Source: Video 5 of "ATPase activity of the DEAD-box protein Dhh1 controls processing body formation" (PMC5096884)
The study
Processing bodies are membrane-less assemblies of RNA and mRNA-decay proteins seen in stressed cells. The authors study how ATP binding, RNA binding and ATP hydrolysis by budding yeast Dhh1 relate to these bodies, in living yeast and with purified components.

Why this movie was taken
It belongs to the test-tube part of the work; there are no cells in it. Recombinant wild-type Dhh1 fused to mCherry (6.25 µM, made in E. coli) was mixed with the RNA analogue polyU (0.075 mg/mL) and ATP with an ATP-regenerating system, in low-salt buffer, 20 µL in a microscopy plate well. The mixture was left for 2 min, then imaged live. No Not1 (a Dhh1-binding protein) or RNase is added in this movie. Red is Dhh1-mCherry; RNA is not labelled. Single panel, widefield fluorescence, 60x oil objective, one frame every 5 s, 61 frames, about 5 min. No scale bar or clock in the frames.

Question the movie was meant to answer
What does Dhh1 look like in this mixture, and how do any assemblies behave over time, including their shape and what happens where they meet?

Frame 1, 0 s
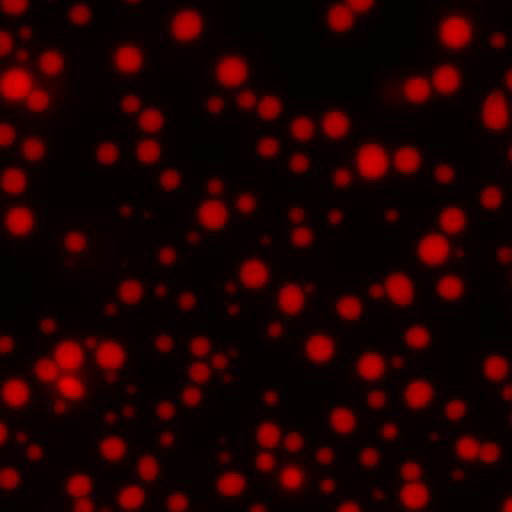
Dhh1 is a DEAD-box ATPase whose two RecA-like domains close around RNA when ATP is bound; hydrolysis and product release let the RNA go. In other work, Dhh1's own ATPase is very slow until Not1 stimulates it. With ATP regenerated and no Not1 here, most Dhh1 should stay in the ATP- and RNA-binding state. One polyU strand can hold several Dhh1 molecules, and weak contacts between them, probably helped by Dhh1's disordered tails, could link the complexes into a condensed phase. The movie asks whether that phase behaves as a liquid, like a minimal processing body, or as a solid aggregate.

After the 2 min wait, Dhh1 has already demixed: Dhh1-mCherry is concentrated in many separate bodies, with little signal in the solution between them. Most are round and smooth-edged over a wide range of sizes, as surface tension would produce in a liquid. Larger bodies look brighter, probably because widefield collects light through their greater depth, so this need not mean denser protein. A few are oval or pear-shaped, notably one at the field's edge, perhaps droplets caught mid-fusion. Other neighbours appear to touch yet stay distinct, possibly lying at different heights. One frame cannot establish fluidity, and polyU, being unlabelled, is only inferred to be inside.

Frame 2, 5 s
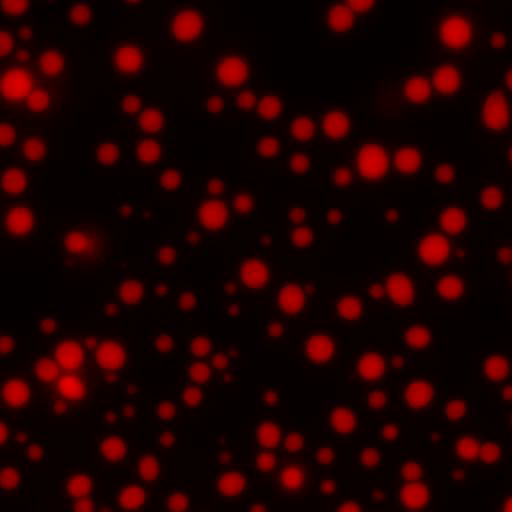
Droplets are still arriving from the solution above. Beside a lone droplet on the left, a diffuse patch of Dhh1-mCherry signal has appeared within 5 s. It is too blurred to lie in the focal plane, so it is probably a droplet sinking toward the well bottom, since condensed protein and RNA are denser than buffer. New condensation there is less likely, because it should start as small, sharp specks. Whether the two will touch or merge is not yet visible.

In the lower-left cluster, the bright oval body looks slightly fuller and rounder, which would fit surface tension relaxing a recent fusion. However, it sits in haze, so another droplet settling over it could give the same look. The pear-shaped body at the edge and the other ovals have not measurably rounded, so any relaxation there takes longer than 5 s. Most droplets hold their place and size, with only slight shifts by a few small ones, suggesting that many already rest on the glass.

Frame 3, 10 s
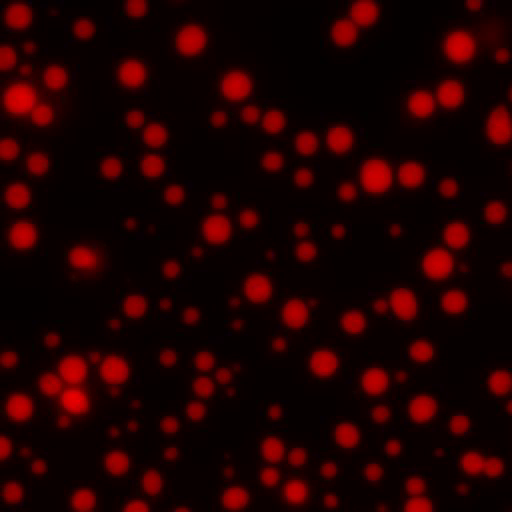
The lone droplet on the left is joining the arrival beside it. The diffuse patch has tightened and the droplet has stretched into it, so the continuous Dhh1 body covers almost twice the area it did at 0 s. A sinking droplet starting to fuse fits best, although a droplet simply lying over it could still look the same.

At lower right, the gap between two touching round droplets has begun to fill with Dhh1-mCherry signal, an early hint of fusion. Flow like this would require Dhh1-RNA contacts weak enough to break and re-form, but the movie does not show those contacts.

None of the large ovals has rounded measurably in these 5 s. The oval right of centre is still about 1.3 times longer than wide and the edge pear keeps its shape, so any relaxation there is slower, perhaps because the interior is viscous or the glass holds them. Neighbouring droplets keep nearly the same spacing; the shared displacement is stage movement, not droplet movement. Many close neighbours remain separate, so proximity alone does not bring rapid fusion.

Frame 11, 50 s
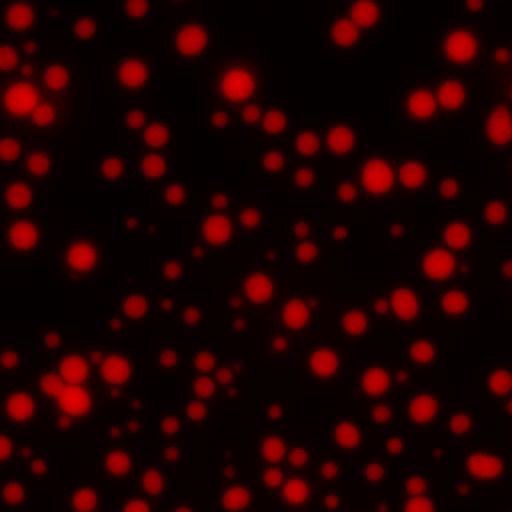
Dhh1 droplets are now clearly coalescing, the strongest evidence so far that this condensed phase flows. At lower right, the two touching round droplets formed one rod-like body by 20-25 s, which has since shortened into a smooth oval: its length-to-width ratio fell from about 1.95 at 20 s to 1.45. Joining was faster than rounding, consistent with a viscous interior, glass adhesion or both. Dhh1-RNA contacts probably break and re-form across the shared interface as surface tension pulls the body together.

The lone left droplet and its diffuse partner have become one larger, brighter sphere, mostly by 25-30 s, which supports sinking and fusion over mere overlap. The upper-centre droplet also enlarged and brightened abruptly by 25 s, with surrounding haze, probably after absorbing another from above. In the lower-left cluster, the oval grew rounder, and since about 40 s its gap to the left neighbour has been filling, so those two are starting to join. The edge pear and the older oval right of centre barely relax, and many close pairs stay separate.

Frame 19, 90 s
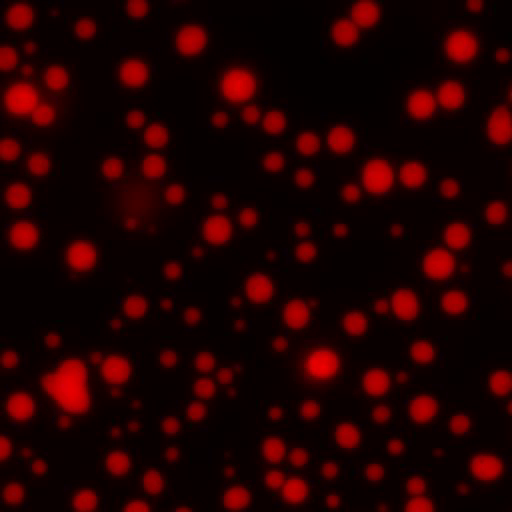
Three touching droplets in the lower-left cluster have merged. The left and lower droplets had a broad bridge by about 55 s, and the upper one became continuous with them at about 65-70 s. The Dhh1 body still has three lobes at 90 s, though the clefts between them have filled: bridges form quickly, then surface tension reshapes the mass more slowly. Viscosity, glass adhesion or both could set that pace. The earlier lower-right fusion is now a shorter, wider oval, only about 1.25 times longer than wide, so its relaxation takes tens of seconds.

Droplets still arrive from above. One below centre gained drifting haze from about 65 s and is now brighter and larger, probably by absorbing a sinking droplet, although some haze remains. A small droplet appeared in focus nearby by 85-90 s, and another out-of-focus patch is forming at upper left. The edge pear and many close pairs remain unchanged, so fusion may need true contact, and adhesion may hold some shapes.

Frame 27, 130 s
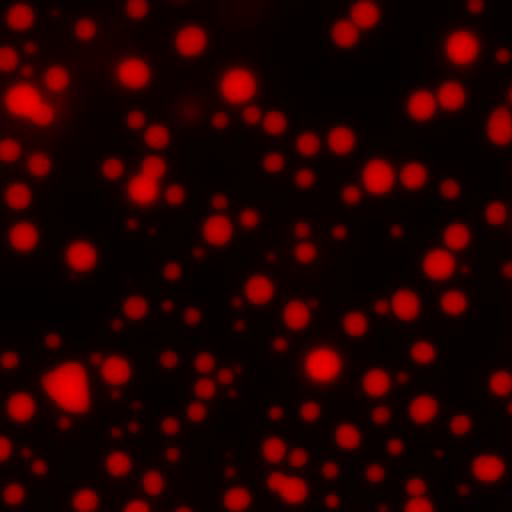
Dhh1 droplets that had sat side by side are now fusing, so lasting separation did not mean they could not fuse. The touching pair at the left edge, in the upper left, began to bridge at about 105-110 s and has a broad neck by 130 s; haze thickened around it, so arriving material may have helped. A pair near the bottom edge closed its gap gradually and bridged at about 120-125 s. Such delay probably reflects slow drainage of the buffer film between droplets, after which the Dhh1-RNA network joins quickly.

The upper-left haze proved to be a sinking droplet: it sharpened within 5-15 s, settled against a neighbour by about 105-110 s, and appears necked to it by 130 s, though some overlap in depth is possible. Another droplet farther up drew in haze on its left side from about 105 s and became larger and rounder, probably by absorption. A new faint patch suggests settling continues.

The three-lobed body has filled its clefts into a rounded triangle, but its corners have hardly moved. Surface tension is smoothing it, while glass adhesion may pin its edge. The edge pear is unchanged.

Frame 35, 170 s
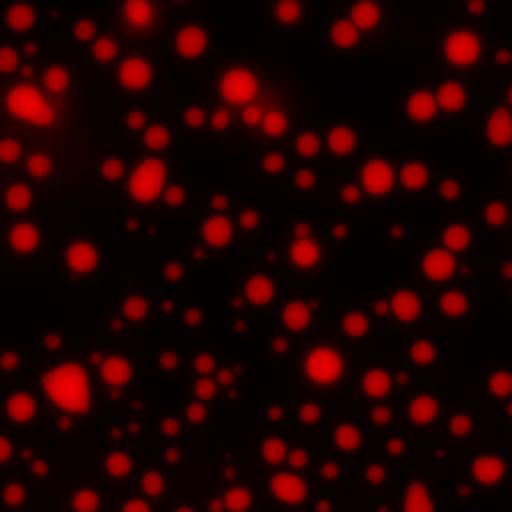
The Dhh1 droplets joined by narrow necks at 130 s have flowed into single bodies, showing that the phase is still liquid. The pair left of centre and the one near the bottom edge lost their waists by about 150-155 s and are now smooth ovals. The two-lobed body near the left edge is now a continuous teardrop, favouring fusion over overlap in depth. Another pair at the bottom edge joined by about 145-150 s and is still tapered. The older oval right of centre has also rounded, but slowly: about 1.3 times longer than wide at 50 s, it is now about 1.1.

The rounded triangle, by contrast, barely changed. Since newer fusions flow freely over this same time, something local must hold it. Edges pinned to the glass would do this, but so could a stiffer interior: in other work, droplets within one Dhh1-RNA sample differed in fluidity [PMC9156751].

Settling continues, with two outcomes. The faint patch seen at 130 s sharpened into a separate droplet by 145 s, and two more landed near the top by 165 s. A central droplet instead gained haze at 135 s and stayed larger and brighter, probably after absorbing an arrival. So droplets grow at least partly by coalescence, and fresh haze beside the large upper-centre droplet suggests more are coming.

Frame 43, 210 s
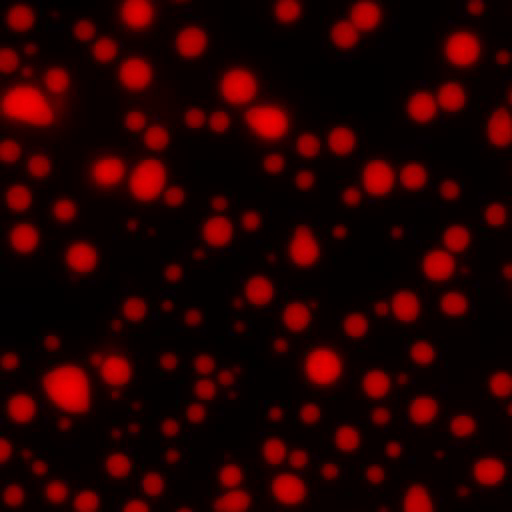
Settling now drives fusion: Dhh1 droplets arriving from above enlarge resting ones, which can then reach their neighbours. The haze by the large upper-centre droplet was one such arrival. It brightened a small droplet below from 175 s, and the swollen body joined its left neighbour by about 205 s, forming a teardrop. Left of centre, an arrival touched a small droplet at 185 s, formed an elongated body by 190-195 s and was nearly round by 210 s. At lower right, another small arrival touched a resting droplet at 180 s and had merged by about 200 s, so small fusions relax within 20-30 s. The left-edge teardrop also swelled on its outer side from 185-195 s as more Dhh1 joined it. Other arrivals landed apart and stayed separate.

The central droplet that swelled at 135 s fits the same pattern: its growth narrowed the gap to the droplet above it, yet the two necked only at about 195-205 s. That wait suggests slow film drainage still delays fusion after contact. The ovals seen at 170 s are rounder. Even the triangle's right side now bulges slightly, suggesting that it creeps rather than being fixed. The edge pear remains unchanged.

No droplet visibly dissolves, consistent with slow ATP hydrolysis without Not1, though this movie cannot test that.

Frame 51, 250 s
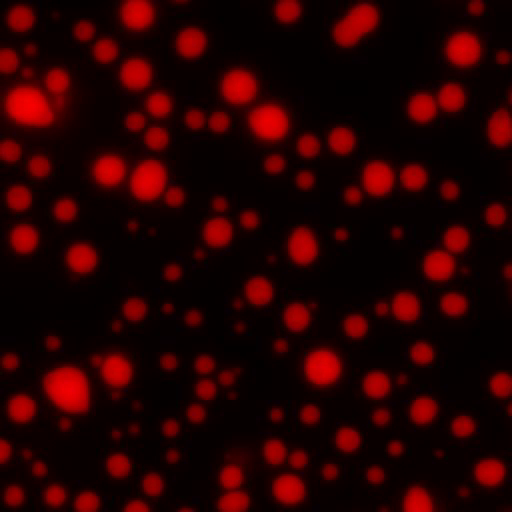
Dhh1 droplets are still liquid after more than four minutes of imaging: new contacts fuse and earlier fusions keep rounding. The teardrop below the large upper-centre droplet has become nearly a sphere, and the central necked pair is now a smooth egg without a waist. Such flow argues against general hardening of the Dhh1-RNA network over this time.

A long-touching pair near the top right began joining at about 225-230 s and formed a broad-waisted rod by 240-245 s. No haze marked an arrival, so this again fits slow rupture of the buffer film, followed by rapid bridging.

Another droplet settled among three neighbours left of upper centre, appearing blurred at 225-230 s and sharp by 235-240 s, but it remains separate. Faint haze near the bottom suggests another arrival. The left-edge teardrop has shortened slightly, whereas the triangle and edge pear barely changed, consistent with something local holding them, such as pinning to the glass.

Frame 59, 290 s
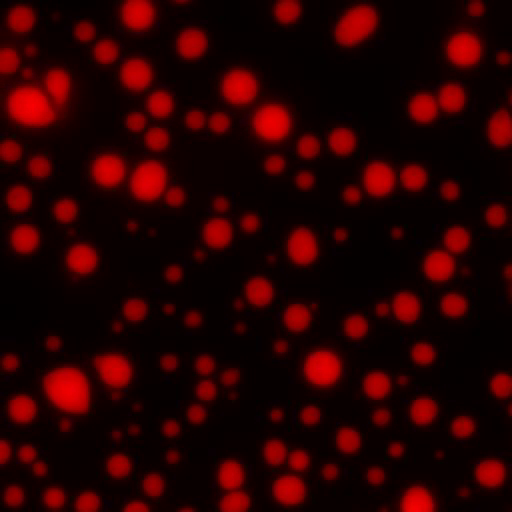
Dhh1 droplets remain liquid at nearly five minutes, with fusions still starting and finishing. The top-right rod has lost its waist and become a smooth oval about 50 s after forming. Near the bottom, the haze seen at 250 s sharpened into a droplet by 255 s, joined its neighbour by 265 s and is now a shortened oval, yet a boundary still separates it from the droplet below.

Contact with small neighbours also leads to fusion. The droplet right of the triangle kept its satellite distinct until about 275 s, then absorbed it by 285-290 s, leaving a shoulder. At upper left, a droplet joined a faint neighbour by about 255-260 s, becoming a teardrop that still has not merged with the larger body beside it.

The teardrop below upper centre is now round, whereas the triangle and central egg barely changed. Late fusion elsewhere argues against general hardening, so a local cause holds these shapes: glass adhesion is possible, and so is a less fluid interior, since in other work droplets in one Dhh1-RNA sample differ in fluidity [PMC9156751].

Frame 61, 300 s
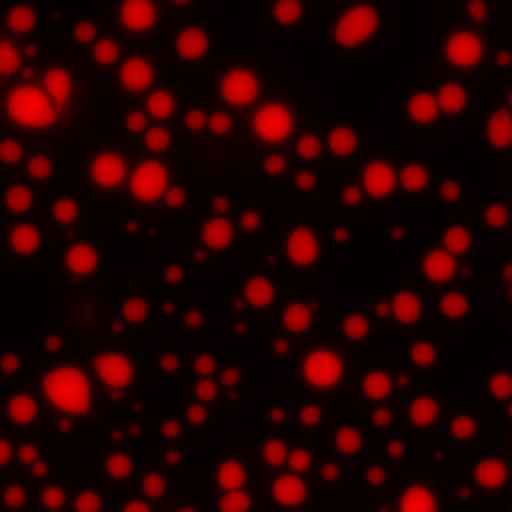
Dhh1 droplets are still behaving as a liquid at the end of the five minutes, with material still settling and joining. The small droplet at the top right edge gained faint haze beside it at 295 s and is elongated by 300 s, so an arrival from above has probably begun fusing with it. The left-edge droplet also grew taller and gained a second lobe, probably by joining a neighbour partly out of view. Two new diffuse patches, one in the open area at left and a fainter one below upper centre, suggest more droplets are sinking.

The triangle, central egg and edge pear hold their shapes, and the upper-left and bottom pairs keep their boundaries, so contact still does not ensure quick fusion.

Overall, Dhh1 with polyU and ATP forms round droplets that merge and relax, which fits weak, exchanging contacts. Fusion shows flow, but the movie measures neither molecular exchange nor ATP's role.

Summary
Dhh1-mCherry had already demixed into mostly round droplets at 0 s. ATP-bound Dhh1 probably binds along polyU, and weak contacts between the complexes hold the condensed phase together; the movie does not show these contacts. Droplets sank from the solution throughout, first as haze and then as sharp bodies, landing alone or merging with resting ones, so the Dhh1 signal in the plane rose by about a quarter. A lower-right pair joined at 10-25 s, was a smooth oval by 50 s and was wider by 130 s. Three lower-left droplets joined between about 45 and 70 s into a rounded triangle whose corners persisted to 300 s. Some long-adjacent pairs joined only later, including at the left edge (105-130 s), near the bottom edge (120-130 s) and near the top right (225-245 s, smooth oval by 290 s). Others fused soon after an arrival, as left of centre (landed by 105-110 s, necked by 130 s). Bridging was fast; rounding took 20-30 s for small fusions and far longer for some large ones. Coalescence and settling enlarged many droplets, while most undisturbed medium-sized droplets kept their signal within a few percent. None visibly dissolved, consistent with slow ATP hydrolysis without Not1 (in other work about 0.001 per second [PMC9156751]).

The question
In this mixture, Dhh1 forms many separate, mostly round droplets of varied size that behave as a viscous liquid. Where they meet, some fuse and relax while others stay apart. The movie answers clearly for appearance and fusion: 0 s shows the round bodies, 0 and 50 s the lower-right fusion, 50 and 130 s the triangle, and 250 and 300 s the top-right rod becoming an oval. The answer is partial for material state, because the triangle and edge pear barely relax and internal exchange is unmeasured. This movie alone cannot judge the roles of ATP or RNA. In the study's companion movies, RNase A removed nearly all droplet signal and the Not1 fragment dispersed droplets within seconds, while buffer alone dimmed them but left most in place, so RNA is needed to maintain them. In other work, Dhh1 with polyU formed no droplets without ATP [PMC9156751].

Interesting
1. Contact does not ensure fusion. The upper-right pair and the pair below it on the right stay side by side from 0 to 300 s, while others join late. The gap near the bottom edge closed steadily before joining, which suits a draining buffer film; charge repulsion or glass pinning could also delay fusion. The delay is certain, its cause is not. Test by bringing droplets together with optical tweezers at different salt concentrations.

2. Rounding is uneven. The lower-right fusion lost half its excess length in about 30 s, the top-right rod in about a minute, and an older oval right of centre in about two minutes, whereas the triangle kept nearly the same elongation from 110 to 300 s. Glass pinning could hold it, but stiffer individual droplets are a real alternative: other work found fluid and arrested droplets in the same sample, with more arrest at low Dhh1-to-polyU ratios [PMC9156751]. Confidence in either is low. Test by comparing coated glass, side-view imaging and FRAP in pinned and round droplets.

3. Tiny droplets persist beside large ones, but not all unchanged. Most keep their signal from 20 to 300 s, while several of the smallest lose about a fifth. Slow transfer through solution to larger droplets could do this, limited by how little Dhh1 is dissolved (threshold near 0.2 µM in similar conditions [PMC9156751]); spreading on glass or changing haze could also contribute. Confidence is low over five minutes. Test by measuring dilute-phase Dhh1 and tracking isolated droplets for hours, with and without Not1.

